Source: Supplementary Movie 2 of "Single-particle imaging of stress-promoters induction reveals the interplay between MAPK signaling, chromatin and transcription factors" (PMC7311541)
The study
The authors use live mRNA reporters in Saccharomyces cerevisiae to follow transcription from osmostress promoters in single cells after hyper-osmotic shock, which activates the MAPK Hog1.

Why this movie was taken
To follow two copies of the same promoter in one cell. In this diploid, one GLT1 locus carries pSTL1-24xPP7sl and the other pSTL1-24xMS2sl; the RNA stem-loops are bound by PP7-mCherry and MS2-GFP, expressed throughout. A bright nuclear focus marks a site of active transcription. Panels, left to right: MS2-GFP (green channel, maximum projection of a Z-stack); PP7-mCherry (red channel, maximum projection); Hta2-tdiRFP, a histone tag marking nuclei (far-red); merge, apparently of green and red. NaCl is added at time 0 (probably 0.2 M, the usual dose; not confirmed for this movie). The printed clock, probably in minutes, runs from -01 to +26. No scale bar is seen.

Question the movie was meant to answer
After osmotic shock, do nuclear foci change in either reporter channel, when, and how do the two channels compare within the same cell?

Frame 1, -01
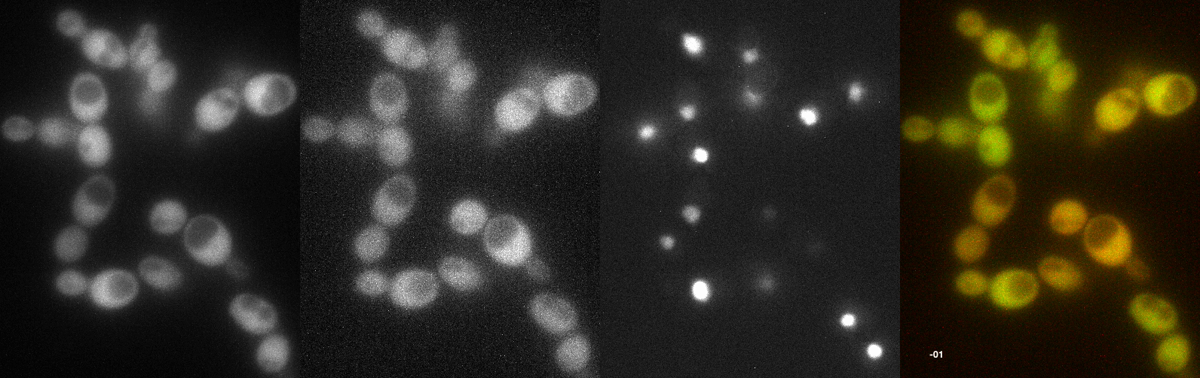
These diploid budding yeast carry two copies of the osmostress promoter pSTL1, each driving an array of RNA stem-loops at one of the two GLT1 loci. Nascent RNA from one copy recruits PP7-mCherry and from the other MS2-GFP, so when many polymerases work on one copy, the coat proteins crowd at that gene as a nuclear spot. From other work, salt draws water out of the cell and activates Hog1, which enters the nucleus and, with transcription factors such as Hot1, recruits chromatin remodellers and polymerase to STL1, normally almost silent. Because both copies share one nucleus and one Hog1 signal, differences between them would expose chance events at each promoter, whereas shared timing would point to the common signal.

One minute before salt, both copies appear silent: no cell shows a distinct focus of either coat protein, although weak transcription could go undetected. Unbound coat proteins fill the cytoplasm and are excluded from the large, round vacuoles, while Hta2 marks compact nuclei, some faint, probably out of focus. The balance of MS2-GFP to PP7-mCherry differs between cells, most likely reflecting unequal coat-protein expression rather than promoter activity, so foci must be judged against each cell's own background.

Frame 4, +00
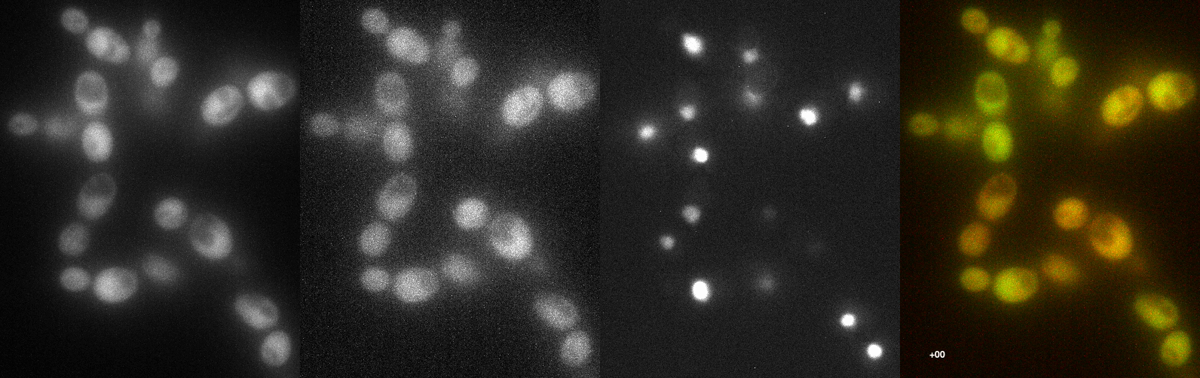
The salt has reached the cells, and they are losing water: most are slightly but clearly smaller at 0 min, after holding their size through the preceding minute. Water leaves down the osmotic gradient within seconds, faster than any transcriptional response, so this is passive shrinkage. The vacuoles also look smaller and less sharply bounded in several cells, consistent with their giving up water to the cytoplasm. A focus shift at salt addition probably adds to the blur and the dimming of some cells, but it does not readily explain smaller outlines in cells that remain sharp.

Neither MS2-GFP nor PP7-mCherry forms a distinct nuclear focus, so both pSTL1 copies still look silent. Hog1 is probably just being activated; polymerases must still be recruited and transcribe the stem-loops before coat proteins can gather. The Hta2 image stays fixed while the cells move, so it cannot show whether nuclei shrink too.

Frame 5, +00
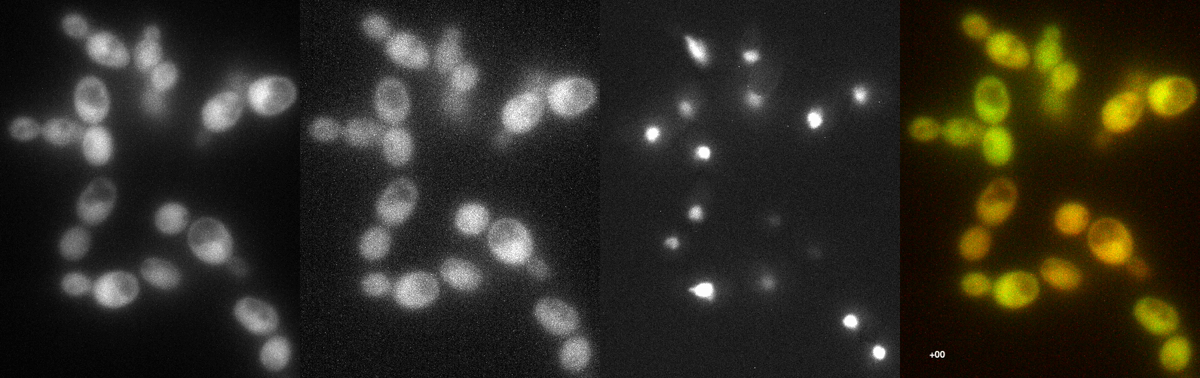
The cells look osmotically squeezed but not yet transcribing. Their outlines hold at about 89% of the pre-salt area, with no further shrinkage and no recovery, as expected if the fast water loss is essentially complete. In other work, regaining volume takes many minutes because glycerol must first accumulate.

Vacuoles again exclude both coat proteins as large, well-bounded compartments, and several blurred cells are sharp again, so much of the vacuolar shrinkage I described earlier was probably defocus. The brighter cytoplasm likewise owes much to refocusing rather than to new or concentrated coat protein.

Neither MS2-GFP nor PP7-mCherry gathers into a distinct nuclear focus, so both pSTL1 copies still appear silent. Hog1 may already be entering nuclei, but nothing here reports it. Hta2, imaged about once a minute, now gives its first view after salt: in two large-budded cells the nucleus is drawn out along the mother-bud axis, the lower one tapering to a point toward its bud. This may be early anaphase, although osmotic deformation cannot yet be excluded.

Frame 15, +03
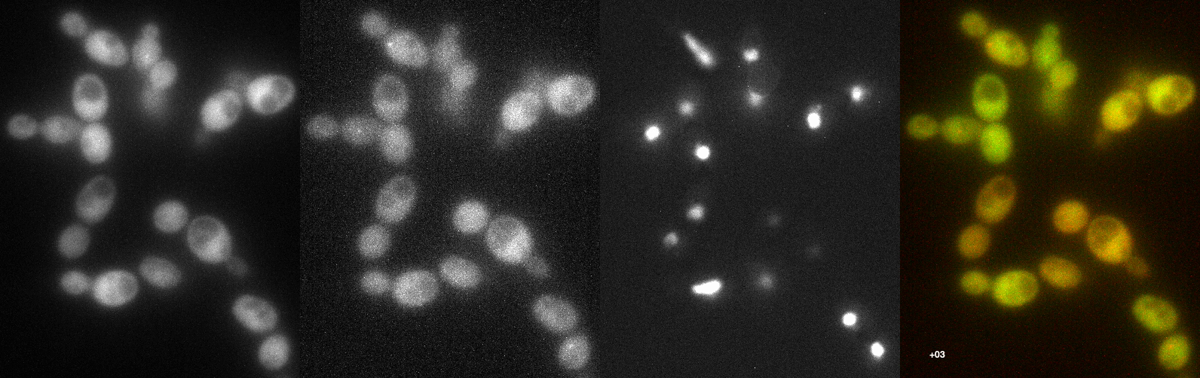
Two large-budded cells are probably carrying anaphase forward despite the salt. Their Hta2-marked nuclei lengthen by roughly a quarter in about two minutes, into rods pointing along the mother-bud axis, toward the neck. This fits an elongating spindle pulling chromatin through yeast's closed nucleus, and so steady a stretch is hard to explain by osmotic deformation. In other work Hog1 can delay mitosis as well as earlier phases, partly by keeping the Cdc14 phosphatase bound to Net1 (PMC9428294), so the salt may slow this anaphase but does not stop it. Neither nucleus has visibly separated its chromatin into two masses.

The cells otherwise keep their reduced size, with no clear volume recovery. PP7-mCherry shows faint pinpoints only at +03, in three cells: near the neck-facing end of the upper dividing nucleus, in the lowermost cell, and in the larger cell of the far-left pair. None has a convincing MS2-GFP partner. They may be the first nascent RNA from one pSTL1 copy, but in this noisy channel they must persist to count. Most cells still look silent.

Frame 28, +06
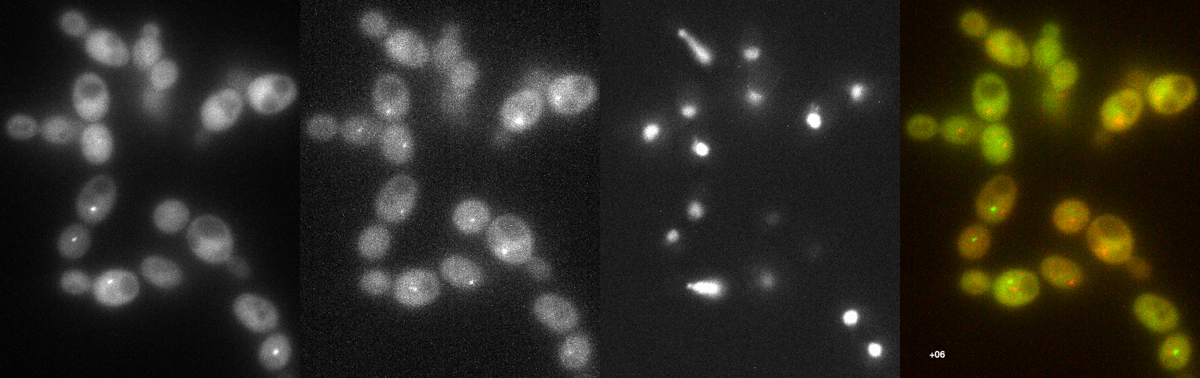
The Hog1 response has now reached the genes: pSTL1 switches on in most cells, but not in step, even between two copies in one nucleus. By +06 about twelve cells show a PP7-mCherry focus and only four an MS2-GFP focus. The far-left cell's +03 pinpoint grows into the brightest early PP7-mCherry focus, still alone. The upper of the two touching upper-left cells gains one by about +04, its partner a weaker one by +05, and the round central cell, its large neighbour and both upper-right cells also show PP7-mCherry alone. In the lowermost cell MS2-GFP joins PP7-mCherry by about +05. The oval cell at mid-left has the opposite bias, a strong MS2-GFP focus around +04 to +05 with a weaker PP7-mCherry focus nearby, and the small cell beside it shows MS2-GFP alone. Such mismatches probably reflect chance steps at each promoter, such as nucleosome removal, although the two reporters may differ in sensitivity.

Both dividing nuclei extend a thin Hta2-marked projection toward the bud, without completed separation. The upper one's PP7-mCherry spot strengthens, then weakens by +06. The lower one carries MS2-GFP from about +04 and PP7-mCherry by +06, so anaphase does not prevent STL1 induction. The cells have begun to swell, to about 92% of their pre-salt area.

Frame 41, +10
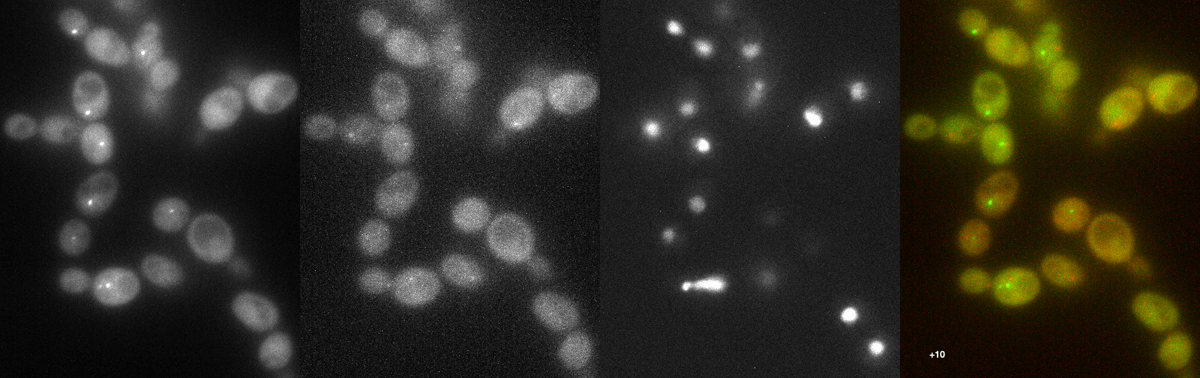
PSTL1 activity peaks and then turns over: MS2-GFP copies join in cells where PP7-mCherry fired first, while early copies begin to fall silent. MS2-GFP foci are most numerous, in about eleven cells, near +08. In the two touching upper-left cells they arise by about +07, two to three minutes after PP7-mCherry, and persist as PP7-mCherry weakens. In the round central cell MS2-GFP joins PP7-mCherry at about +08 and alone remains clear by +10. The far-left cell keeps PP7-mCherry throughout, with only a minute-long MS2-GFP flash at +08 to +09. The small cell beside the oval one reverses the order, adding PP7-mCherry from +07 to +09. The left-hand cell of the upper-right pair keeps PP7-mCherry without MS2-GFP, and both reporters fade in the lowermost cell. Chance steps at each promoter fit these offsets, though the common PP7-mCherry lead could partly reflect the reporters.

The upper dividing nucleus resolves into two Hta2 masses by +10. An MS2-GFP focus appears on the mother side of its neck at about +08 and lies in the bud by +09, so a copy is transcribed while being segregated. The lower nucleus stays joined but shows two PP7-mCherry foci and later a second, fainter MS2-GFP focus, probably separating sister copies. Near the top, a blurred nucleus stretches toward an adjoining cell without a nucleus, perhaps a third anaphase.

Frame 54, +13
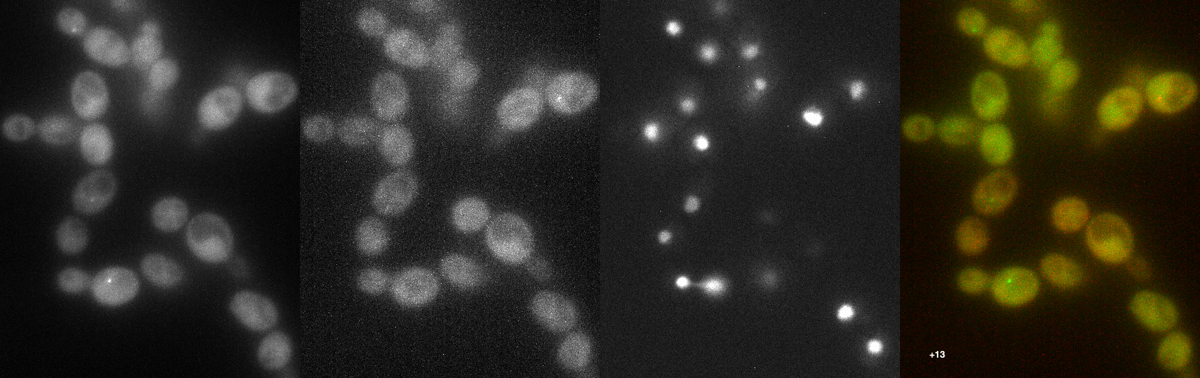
Shutdown now outpaces activation, though each pSTL1 copy still follows its own timing. The round central cell loses MS2-GFP soon after +10. The oval cell's focus dims over about three minutes, as expected if initiation stops and polymerases already on the gene run off. The two touching upper-left cells keep MS2-GFP longer, losing it only by +13. In other work, Hog1 activity falls as glycerol accumulates; that is probably the common cause. Hog1 is not reported here, but the cells have regained nearly all their lost area by +13, as expected of adaptation, although growth may contribute.

Some copies still fire. The far-left cell's long PP7-mCherry focus ends soon after +10, and its MS2-GFP copy then fires a second time, more brightly, from about +11 to +13, so one copy can pulse twice. In the upper-right pair, PP7-mCherry fades in the left cell and strengthens again in the right, where a weaker focus had been present since about +05. The cell beside the lowermost one starts only now, with PP7-mCherry alone from about +11 to +13. These signals argue against bleaching alone.

The lower dividing nucleus has resolved into two Hta2 masses joined by a thin bridge, probably late anaphase, while its mother cell keeps an MS2-GFP focus. The blurred nucleus near the top now sends a compact mass into the adjoining cell.

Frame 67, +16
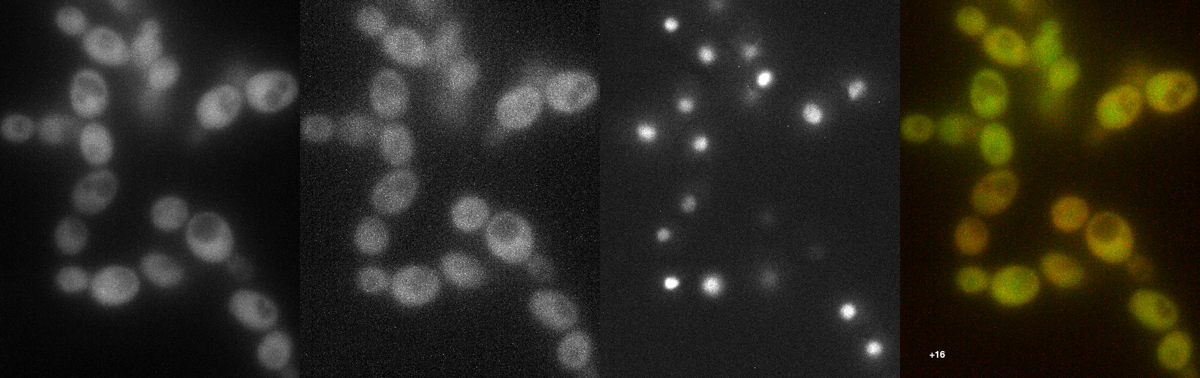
The osmostress response at pSTL1 is now switched off as far as these reporters can show: no cell keeps a distinct focus of either coat protein at +16. The last copies still stop at different times. In the upper-right pair, the right cell's PP7-mCherry focus is lost by about +14, while the MS2-GFP focus in the lower dividing mother dims through +14 and is gone by about +15. The faint MS2-GFP spot in the upper dividing cell's bud also fades. Cytoplasmic coat protein remains visible, so bleaching alone is an unlikely cause; probably initiation has ceased and the last polymerases have run off as Hog1 signalling declines. The timing fits adaptation, because the cells have returned to about their pre-salt area by +15. Weak transcription could still escape detection.

The lower dividing cell completes chromatin separation. Its Hta2 bridge disappears by about +14, briefly leaving the bud's mass tapered toward its sister before both become compact, consistent with late anaphase ending and the spindle probably disassembling. Near the top, the cell that began without a nucleus now holds a bright compact one, and a faint out-of-focus mass stays behind in its blurred neighbour, so a third division has very probably segregated its chromatin. Cytokinesis is not reported.

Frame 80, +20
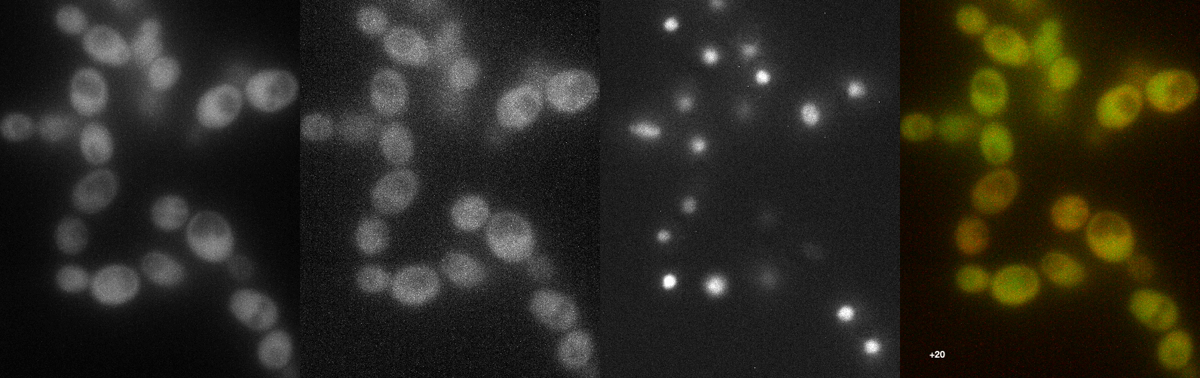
PSTL1 stays off while one more cell appears to enter anaphase. No MS2-GFP or PP7-mCherry focus returns in any cell between +16 and +20, so neither copy is detectably re-firing; across the population this looks like a single wave, even though individual copies could pulse within it. In other work Hog1 has largely been inactivated by this stage, which probably leaves the promoter without the kinase it needs.

In the far-left pair, whose larger cell fired both copies during the wave, the Hta2-marked nucleus changes from a slight oval to a rod over about four minutes, pointing toward its small neighbour, which shows no nucleus of its own. That neighbour is probably its bud, with a lengthening spindle drawing chromatin toward it. A mitotic delay easing as Hog1 declines would fit, but unperturbed cell-cycle timing could too. In the blurred pair near the top, the faint Hta2 mass draws further from its bright sister, the end of the segregation already under way during the wave. The cells hold about their pre-salt size, so they behave as adapted to the salt.

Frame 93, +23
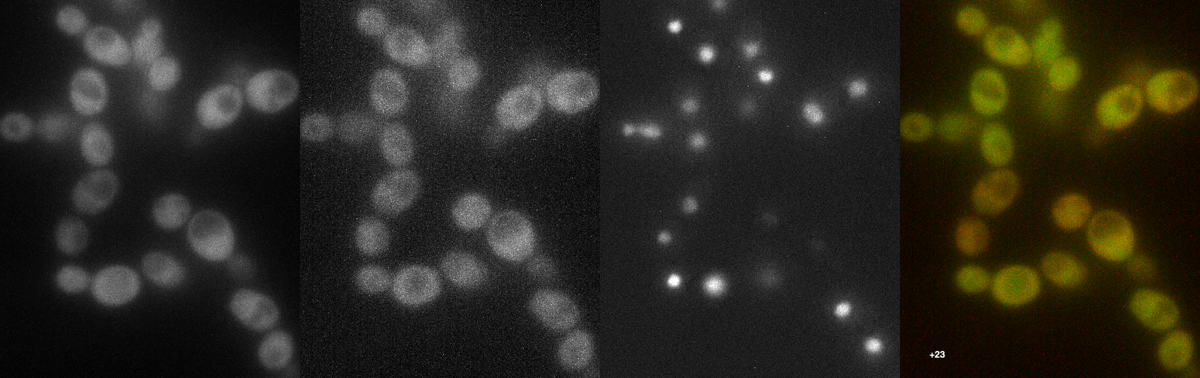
The far-left cell is now passing chromatin through the bud neck, which supports my reading that it had entered anaphase. Its Hta2-marked rod forms a small knob at the end facing the neighbour just after +20. Over the next three minutes the knob enlarges and moves outward, joined to the larger mass by a narrow waist. The knob now reaches the edge of the neighbour, so that cell is very probably its bud. A lengthening spindle is probably pulling the leading chromatin through the neck while the nuclear envelope, closed in yeast mitosis, is squeezed around it. The two masses remain connected and unequal, so segregation is unfinished. The two masses near the top hold their distance, as expected once that earlier division has finished separating its chromatin.

Neither MS2-GFP nor PP7-mCherry forms a new focus in any cell, including this dividing one, so both pSTL1 copies stay undetectably active. Continued silence strengthens the case for a single transcription wave. Cell size holds at or slightly above its pre-salt value, so no renewed water loss is seen and growth may have resumed.

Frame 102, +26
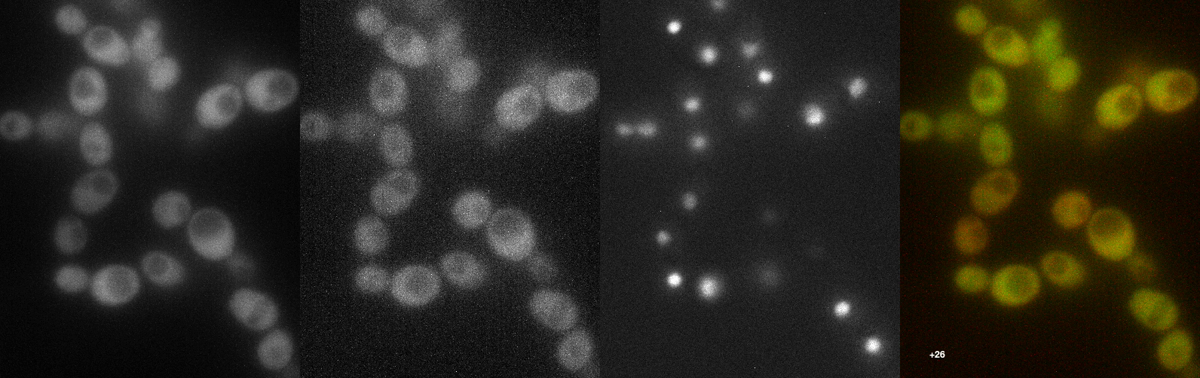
The far-left cell is sharing its chromatin more evenly between mother and bud. The knob of Hta2 that entered the neck has become a rounded mass in the bud, while the mother's elongated mass shortens, so the two are nearly equal by +26. Their centres hardly move apart, so chromatin is probably still being drawn through the neck. A faint waist still joins them, though blur in this out-of-focus pair could exaggerate it, so separation is not shown to be complete.

Neither MS2-GFP nor PP7-mCherry forms a nuclear focus, even in this dividing cell; both pSTL1 copies have now been undetectably active for more than ten minutes. The cells end slightly larger than before salt, through volume recovery and probably some growth. Size returned at about the time the last foci vanished, which fits adaptation ending Hog1 signalling but does not prove it. Overall, salt triggered one transient wave, from about +3 to +15. The shared window fits a common Hog1 signal, while unmatched onset and duration within single nuclei probably reflect chance events at each promoter.

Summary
Salt draws water from these diploid yeast within seconds; from other work, it also activates Hog1, which helps recruit chromatin remodellers and polymerase to pSTL1. When many polymerases transcribe a stem-loop array, coat proteins gather there as a nuclear focus. Both copies appear silent at -01, and outlines shrink to about 87-89% of their area within about a minute. Faint PP7-mCherry pinpoints appear by +3, PP7-mCherry marks about twelve cells by +6, and MS2-GFP peaks near +8 in about eleven. From about +7 to +12 some copies start or fire again as others stop; losses dominate by +13, and no focus remains from +16 to +26. Polymerases probably finish and run off as Hog1 signalling declines; Hog1 is not reported, but the cells regain their pre-salt area by about +15. Two large-budded cells, already elongating their nuclei by +3, divide their chromatin during this wave, resolving two Hta2 masses by about +10 and +13. A blurred pair near the top very probably does so between about +8 and +16. A far-left cell follows from about +20, nearly sharing its chromatin by +26.

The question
Yes: foci change in both channels, appearing from about +3, most numerous at +6 to +9 and gone by about +15. The copies share this window but not exact timing. Eleven tracked cells (one mother-bud pair counted once) show both reporters at some time: PP7-mCherry leads by roughly two minutes or more in seven, MS2-GFP leads in three, and the oval cell starts both almost together. Four show PP7-mCherry only. The far-left cell's PP7-mCherry lasts from +3 to +10, while its MS2-GFP fires twice, at +8 and from +11. The -01, +10 and +20 frames show off, on and off; the frames between show the order. The movie answers when clearly, but compares copies only partly: the PP7-mCherry lead could reflect the reporters, weak copies may look silent, and few cells are seen, so correlation needs calibrated traces and swapped reporters.

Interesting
First, pSTL1 fires during anaphase: the lower dividing nucleus carries both reporters at +6, later as doubled foci that are probably sister copies, and an MS2-GFP focus crosses the upper cell's neck into the bud between +8 and +10. Segregating chromatin may therefore stay open to induction. I am fairly sure; a spindle marker and scoring of foci by cell-cycle stage would test it.

Second, two cells continue anaphase through the shock and a blurred third begins elongating near +8, while the far-left cell enters only after foci vanish. In other work Hog1 can delay every phase, mitosis included (PMC9428294), yet here it does not block segregation. With four cells, confidence in any delay is low. Mock-treated and hog1-deleted cells with a Hog1 relocation reporter would test it.

Third, cell size returns to its pre-salt value at about +15, just as the last foci vanish, and cells of the study's haploid-style single-reporter movie recover on the same schedule. Restored volume may end Hog1 signalling and so transcription. I am fairly sure of the recovery, though growth adds to it, but not of the cause; cells unable to make glycerol would show whether foci then persist.

